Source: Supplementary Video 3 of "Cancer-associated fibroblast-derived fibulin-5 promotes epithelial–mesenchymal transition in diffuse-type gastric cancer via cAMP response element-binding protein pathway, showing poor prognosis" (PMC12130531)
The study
The authors grow human diffuse-type gastric cancer cell lines alone or with fibroblasts isolated from patients' stomach tissue, and test what fibroblasts and the secreted matrix protein fibulin-5 do to the cancer cells.

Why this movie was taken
It is one of five live-cell movies: MKN-45 alone, with fibroblasts from paired normal gastric tissue (NAFs), with cancer-associated fibroblasts (CAFs; this one), with control-siRNA CAFs, and with FBLN5-siRNA CAFs. MKN-45 cells stably express GFP; CAFs are untreated and described as spindle-shaped when isolated. Co-culture ratio 5:1. Single panel: grey transmitted-light-type image (methods: digital phase contrast, 20x, Operetta CLS). Coloured patches and lines are overlaid; they look like software cell outlines and tracks, but their colour code is not explained. Methods give imaging every 30 min for 96 h; the movie has 31 frames, so its frame interval is uncertain. No clock or scale bar.

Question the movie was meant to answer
How do MKN-45 cells move and behave over time when cultured with CAFs?

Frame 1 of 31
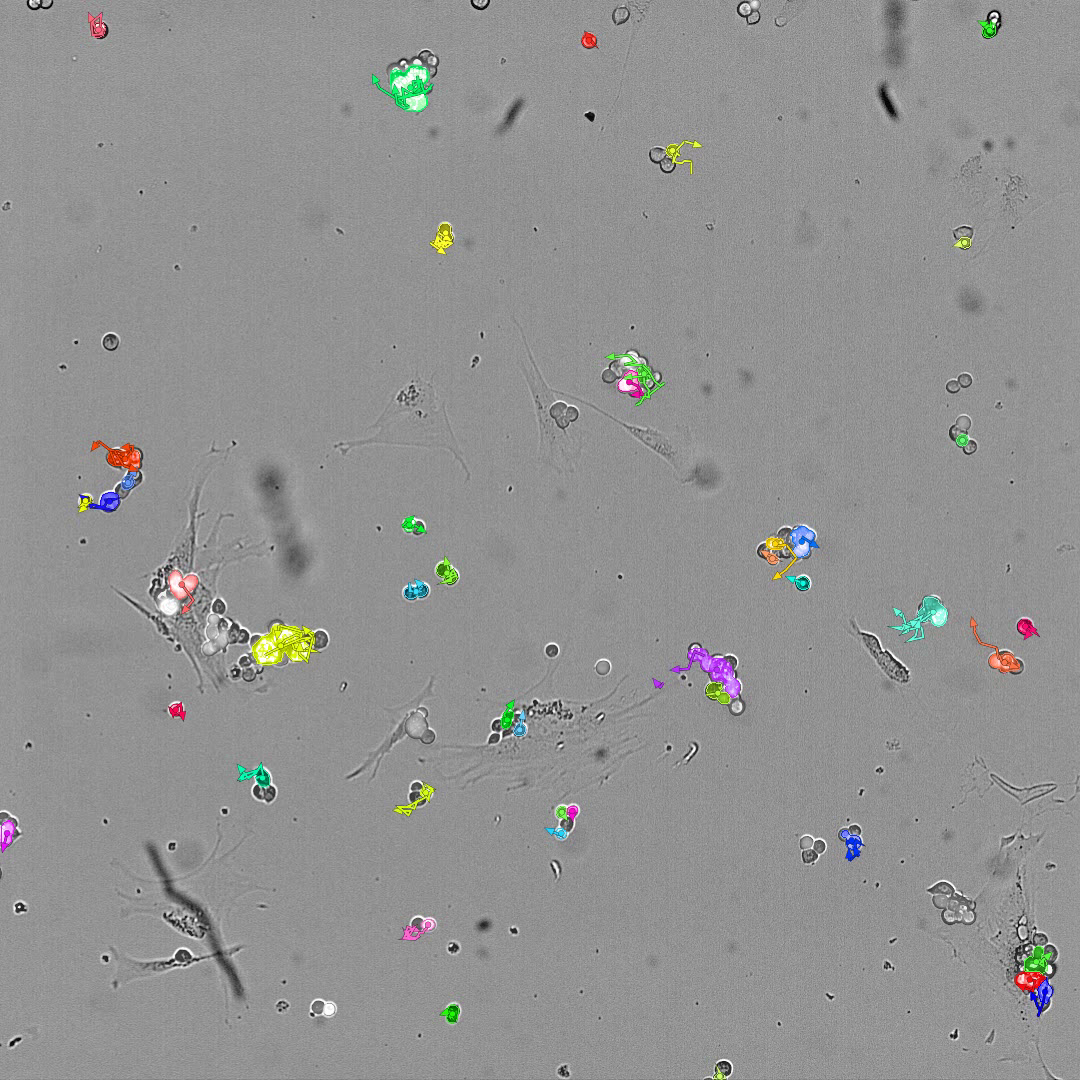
Two cell types share this dish: MKN-45 gastric cancer cells and patient-derived CAFs. They are told apart here by shape, since the frame has no explained GFP signal. MKN-45 is a poorly cohesive line, and in other work its cells often stay round and loosely attached. CAFs grip the substrate through adhesions and actin bundles, pull on it, and secrete matrix and soluble factors; fibulin-5 is a secreted matrix protein that can bind integrins. The experiment asks whether CAFs, through contact, matrix or diffusible signals, change how the cancer cells move, gather and survive.

The culture is still sparse. The CAFs have already attached and spread into thin, polarised or many-armed cells with long processes and granular material in the cell body, probably around the nucleus, so plating was probably at least hours earlier. The MKN-45 cells remain round, as singles, pairs and compact clusters of perhaps a dozen. Several groups sit on or against CAFs, including a chain of cells beside a branched CAF, but many touch no fibroblast. Contact may reflect capture by CAFs or simply where cells settled, and clusters may have been seeded as clumps. The tracks are already drawn at the first frame, so they cannot yet be read as movement seen here.

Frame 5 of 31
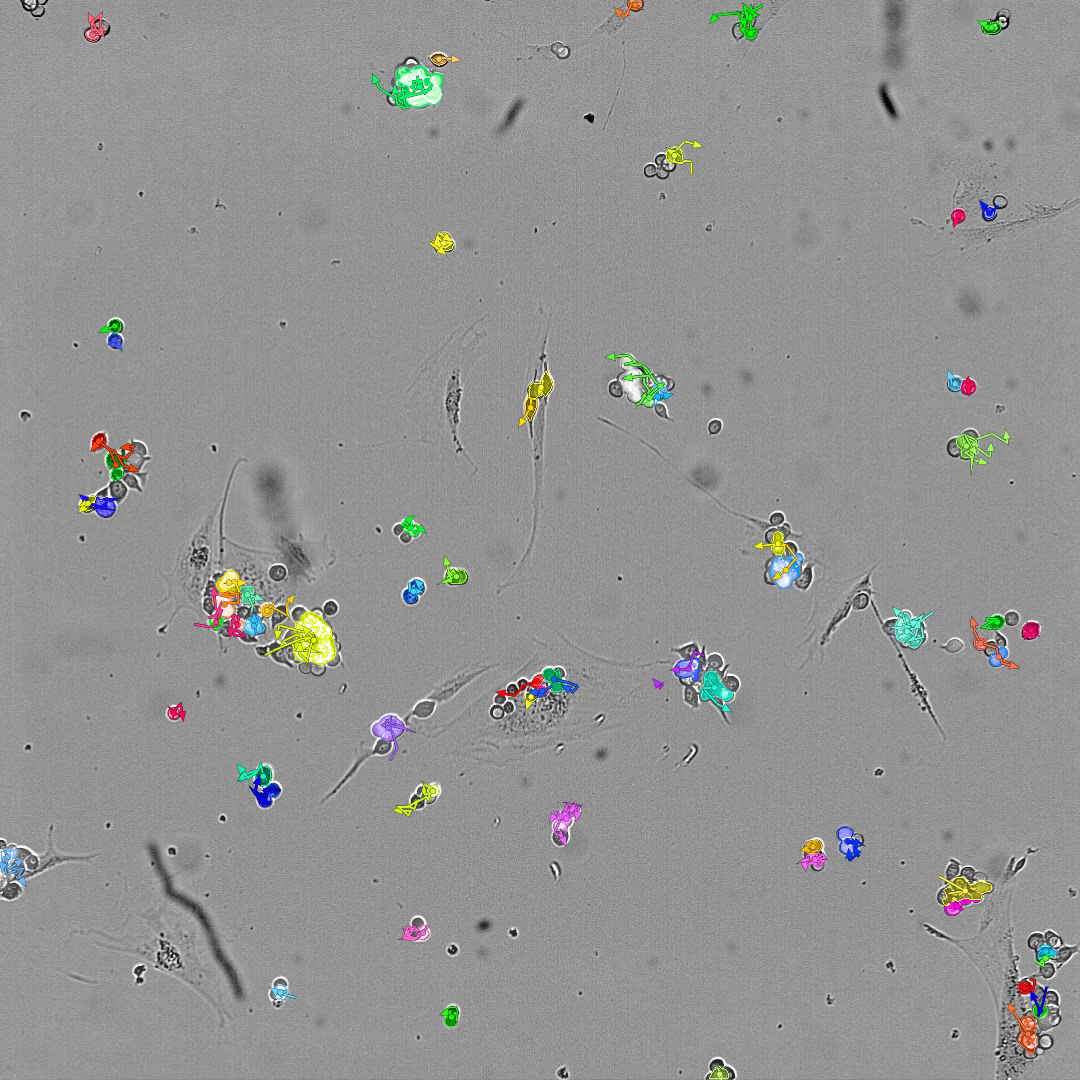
The CAFs are doing most of the travelling, and the cancer cells on them are starting to change shape. The broad central CAF draws in to a narrow spindle, and its neighbour migrates away until its leading end reaches a MKN-45 cluster, so here contact arises because the fibroblast came to the cancer cells. Both moves probably reflect actomyosin contraction and adhesion turnover.

On the spindle that was left behind, a round MKN-45 trio first becomes angular, then cells stretch along the CAF's axis; other cells line up along a second thin CAF. The cancer cells may be adhering to the CAF or its matrix and using it as a guide, or being stretched passively as it moves. Several pairs away from CAFs barely shift, yet a few cells in clusters reached at most by a fine CAF process also grow pointed ends, so lying on a CAF body is not required. One isolated cell becomes two, probably by division, though an arrival between frames is possible.

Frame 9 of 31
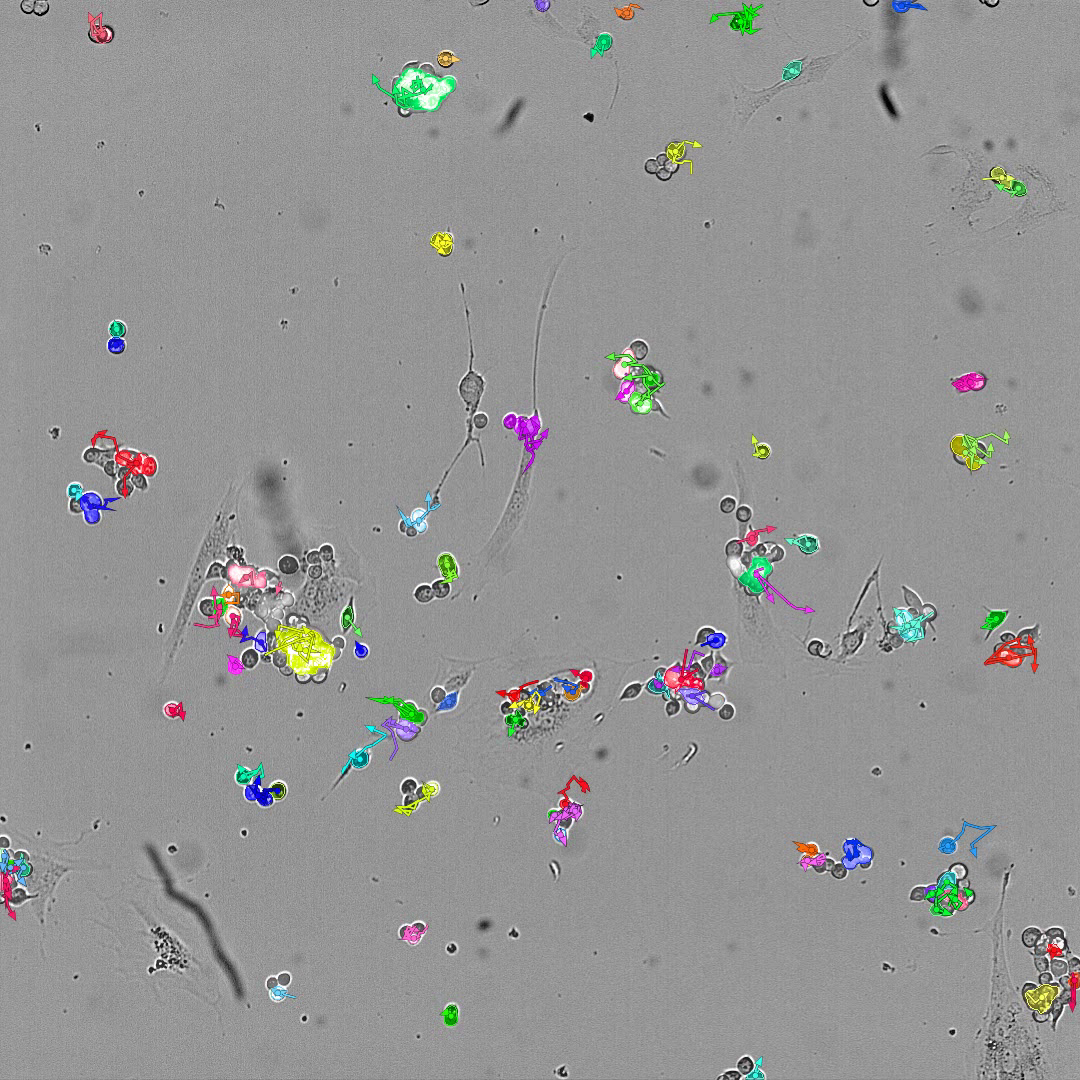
Alignment along the CAFs now looks like a reversible state, which MKN-45 cells leave to divide. On the thin lower CAF, a stretched cell rounds up, becomes two round cells, then one regains an angular, spread shape; this fits mitotic rounding, division and re-adhesion. So contact with a CAF does not stop this cell dividing.

The cells on the central spindle bunch up, stretch again and re-bunch while the CAF's body glides past and leaves them on its trailing process. They probably hold on with weak, changing adhesions, rather than simply being stretched by the CAF as I suggested might happen. The granular CAF on the other side of that spindle, still spread at frame 8, draws into a compact oval body hung on thin beaded processes, one of which reaches a nearby trio. This could be strong contraction, or mitotic rounding with retraction fibres still attached. Farther along, a CAF withdraws its long tail and spreads beneath its cluster, which shifts with it, so traction probably repositions cancer cells.

Many groups without a visible CAF barely move, though one single cell drifts clearly, so movement is not exclusive to contact.

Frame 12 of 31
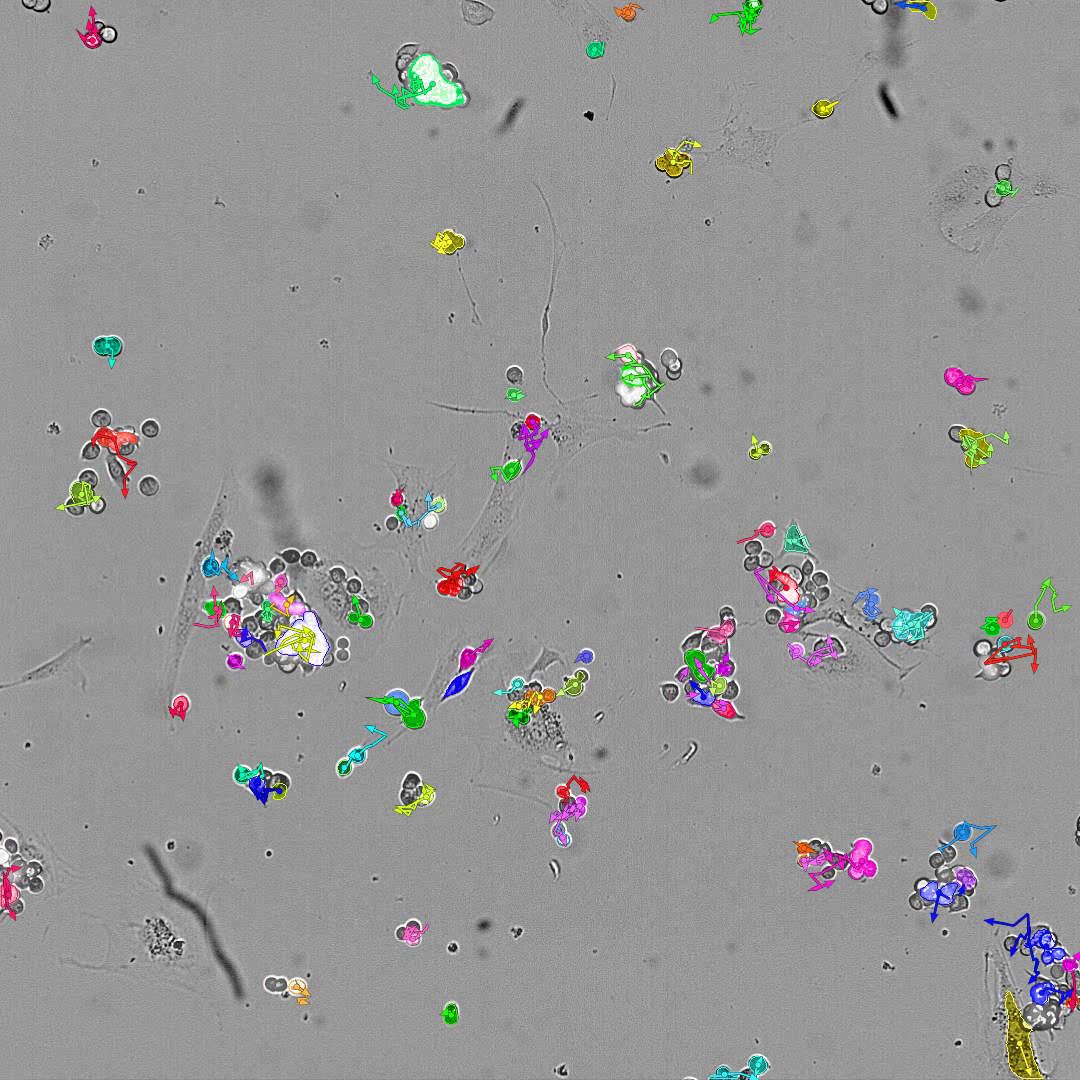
The stroma now seems to be expanding as well as moving. The granular CAF's compact body gives way, within one frame, to two smaller CAF-like cells on opposite sides of where it lay. This is probably a division, so its compaction was at least partly mitotic rounding with long processes still attached, although one of the two could have been hidden or arrived separately. One cell spreads among the former trio, the other sends out arms beside the central spindle's cluster.

The central spindle reaches another trio ahead of it, and a CAF near the top extends to a small cluster, again bringing the fibroblast to the cancer cells. On the lower thin CAF, the two MKN-45 cells from the earlier division, still overlapping at frame 10, become stretched end to end along its axis, so daughters born on a CAF can realign with it.

A cluster with no visible CAF also loosens, shedding rounded cells around it, so scattering does not clearly require direct contact; secreted factors or intrinsically weak cohesion could explain it.

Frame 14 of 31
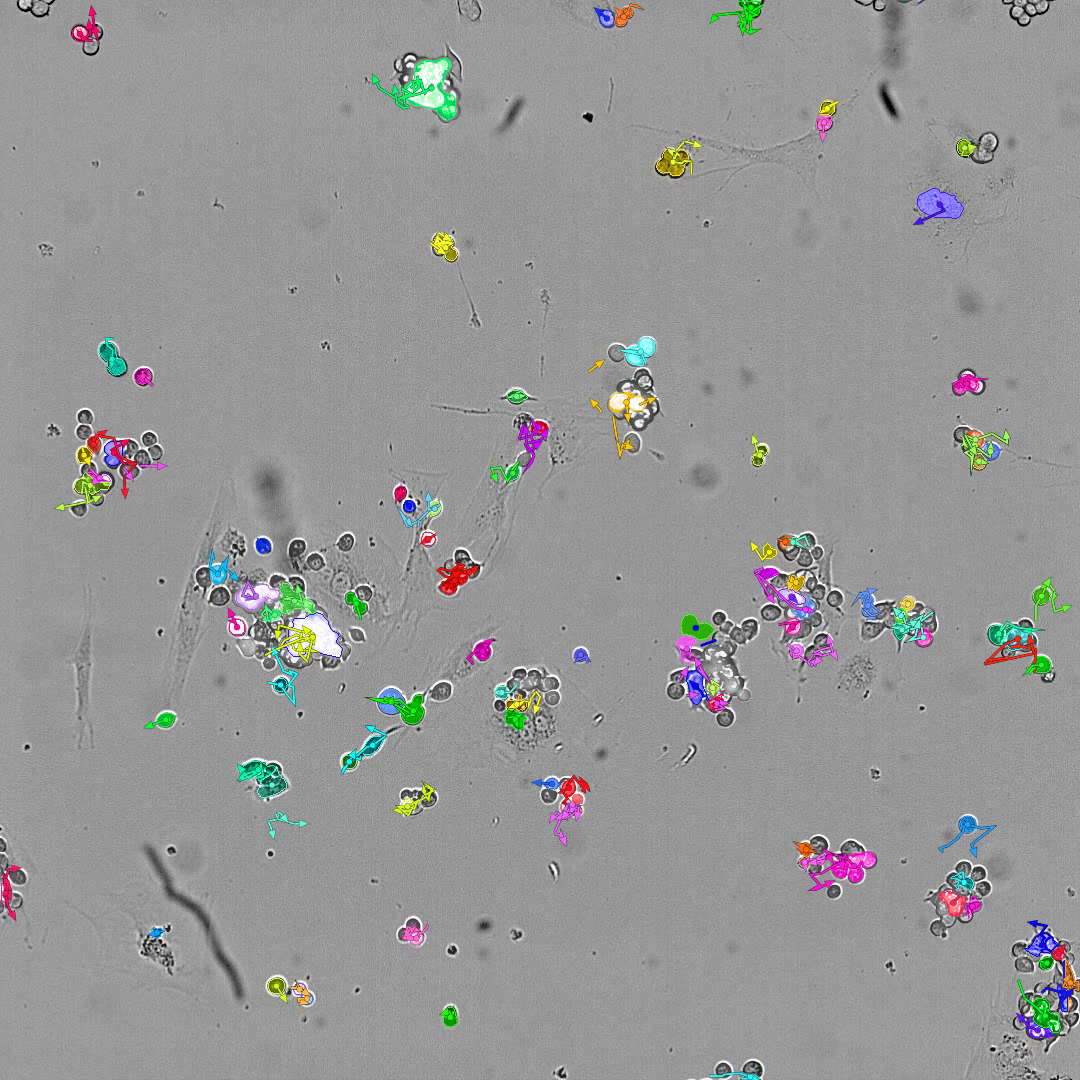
The CAFs are remodelling their arms within one or two frames, while MKN-45 cells rearrange beside them. The central spindle's long thin process still spans a wide gap at frame 13, but its lower end now barely reaches the cells below, and at frame 14 only beaded remnants lie along its former line. It has probably broken under tension and been lost, since a process reeled back to its cell would not leave a trail of pieces. A CAF near the top pulls into a concave, many-armed shape between two cancer-cell groups, where one small cell becomes two, probably by division. Another CAF swings into a narrow upright spindle with no cancer cells aboard, so CAF polarity does not depend on touching them.

On the lower thin CAF, one stretched MKN-45 cell rounds up without visibly dividing while a pair beyond it stays elongated. Elongation is therefore controlled cell by cell, and rounding may be mitotic entry or simply weakened adhesion. A chain at the big left cluster's edge separates into single cells, partly near a spread CAF, consistent with weak cohesion. Some overlays outline CAF bodies, so the tracks do not report cancer cells alone.

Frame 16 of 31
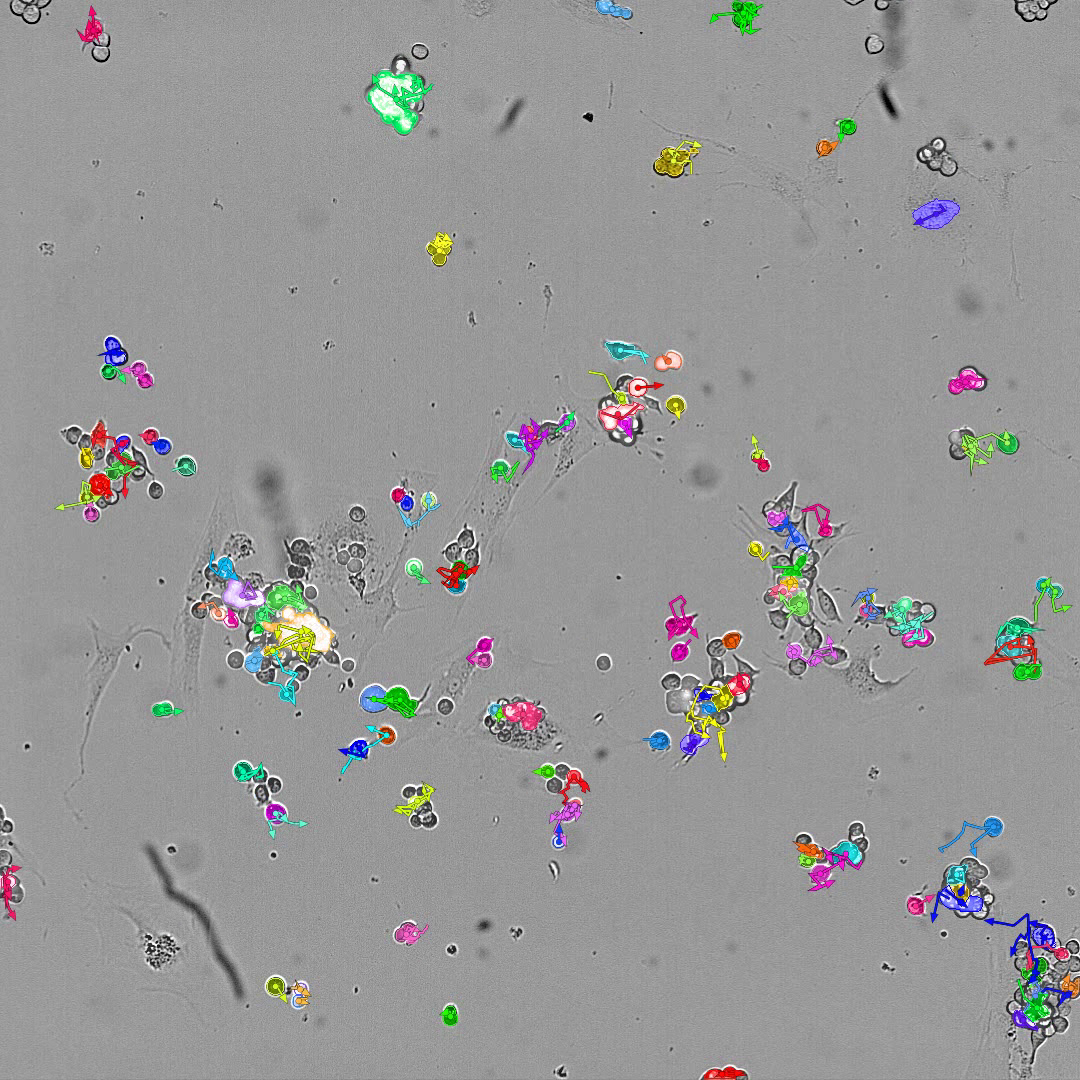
MKN-45 cells are now changing shape collectively where CAFs spread among them. In the right-central group, cells that were mostly round become pointed and form a loose column between thin CAF extensions, while the granular CAF beside it unfurls, first as a curved sheet and then with pointed arms. Adhesion to the fibroblasts or their deposited matrix probably supports this spreading, but fibulin-5 itself cannot be seen.

Contact does not fix that shape. The stretched pair on the lower thin CAF shortens, and one cell becomes round; farther along the same CAF, another MKN-45 cell rounds and then becomes two, supporting division while on the fibroblast. On the central spindle, cancer cells string out toward a neighbouring cluster, from which single cells separate.

The formerly upright CAF bends and broadens its body near the big left cluster, trailing a long tail, probably repolarising. Some cells without a visible CAF also become pointed, so direct contact still does not explain every change.

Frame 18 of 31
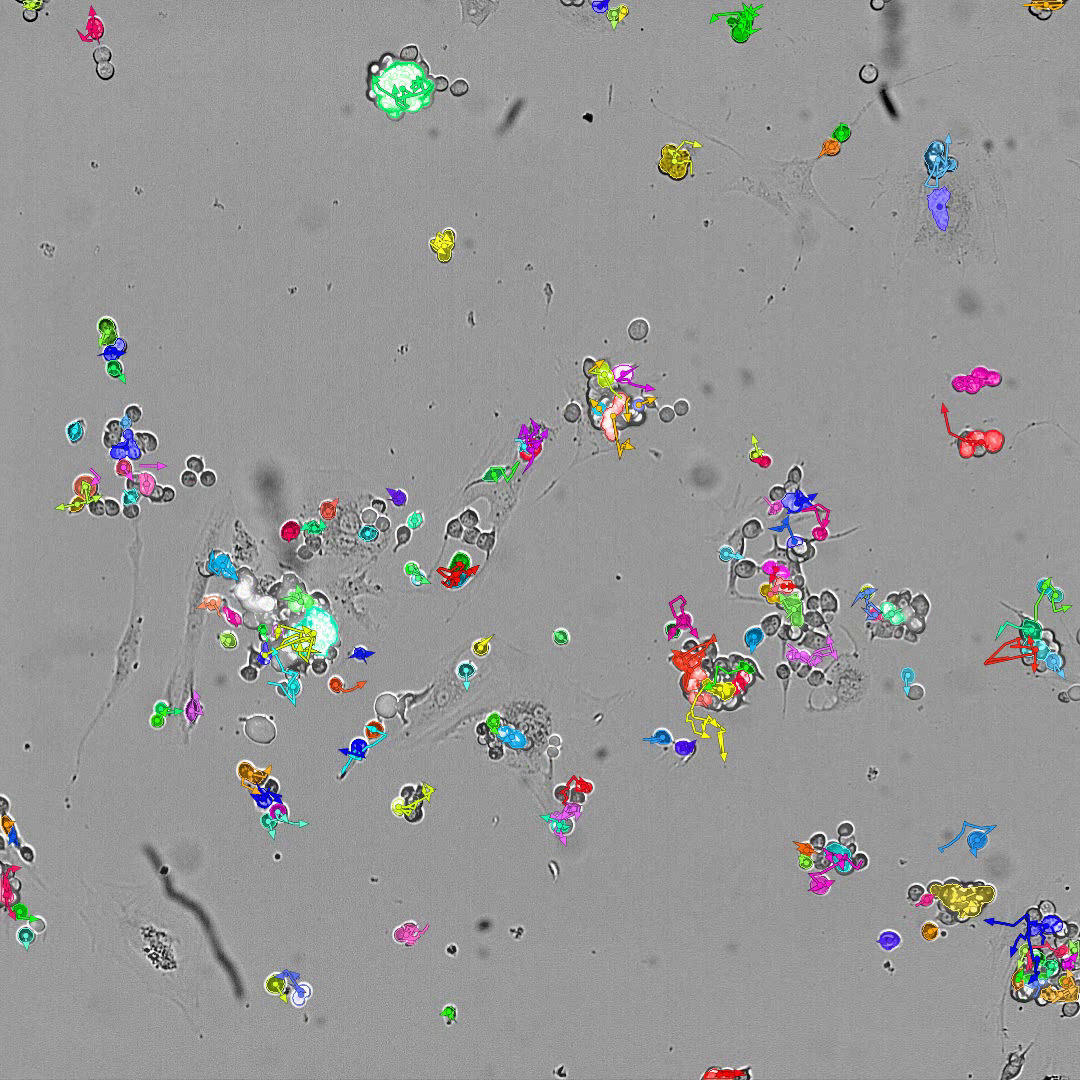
The spreading I called collective proves transient. In the right-central group, many pointed MKN-45 cells become rounder after the granular CAF beside them withdraws its arms and compacts. The CAF is already compact at frame 17, while several cells are still sharply pointed, so they do not let go at once; short-lived adhesion and traction probably contribute. The cluster at the tip of the central spindle follows the same course: its angular and stretched outliers give way to round cells around a compact core, although CAF processes still radiate beneath it.

Other CAFs do the opposite. The bent one straightens into a long spindle whose leading process reaches the upper-left cancer-cell group. The compact granular CAF near the lower thin CAF sends out a thin ruffled margin, then broadens and reaches a group below. Contact is thus made and lost locally, rather than simply accumulating.

Two large, pale, smooth round cells now stand out near the lower thin CAF, roughly 1.5 to 2 times as wide as ordinary single cells. The one beside the stretched cancer cell is probably not new: a large pale round cell has sat on that CAF since the first frame. Such persistence argues against ordinary mitotic rounding and leaves an enlarged, possibly polyploid, living cell or a slowly swelling one. The other lies free and may have detached from the same CAF or from the big left cluster.

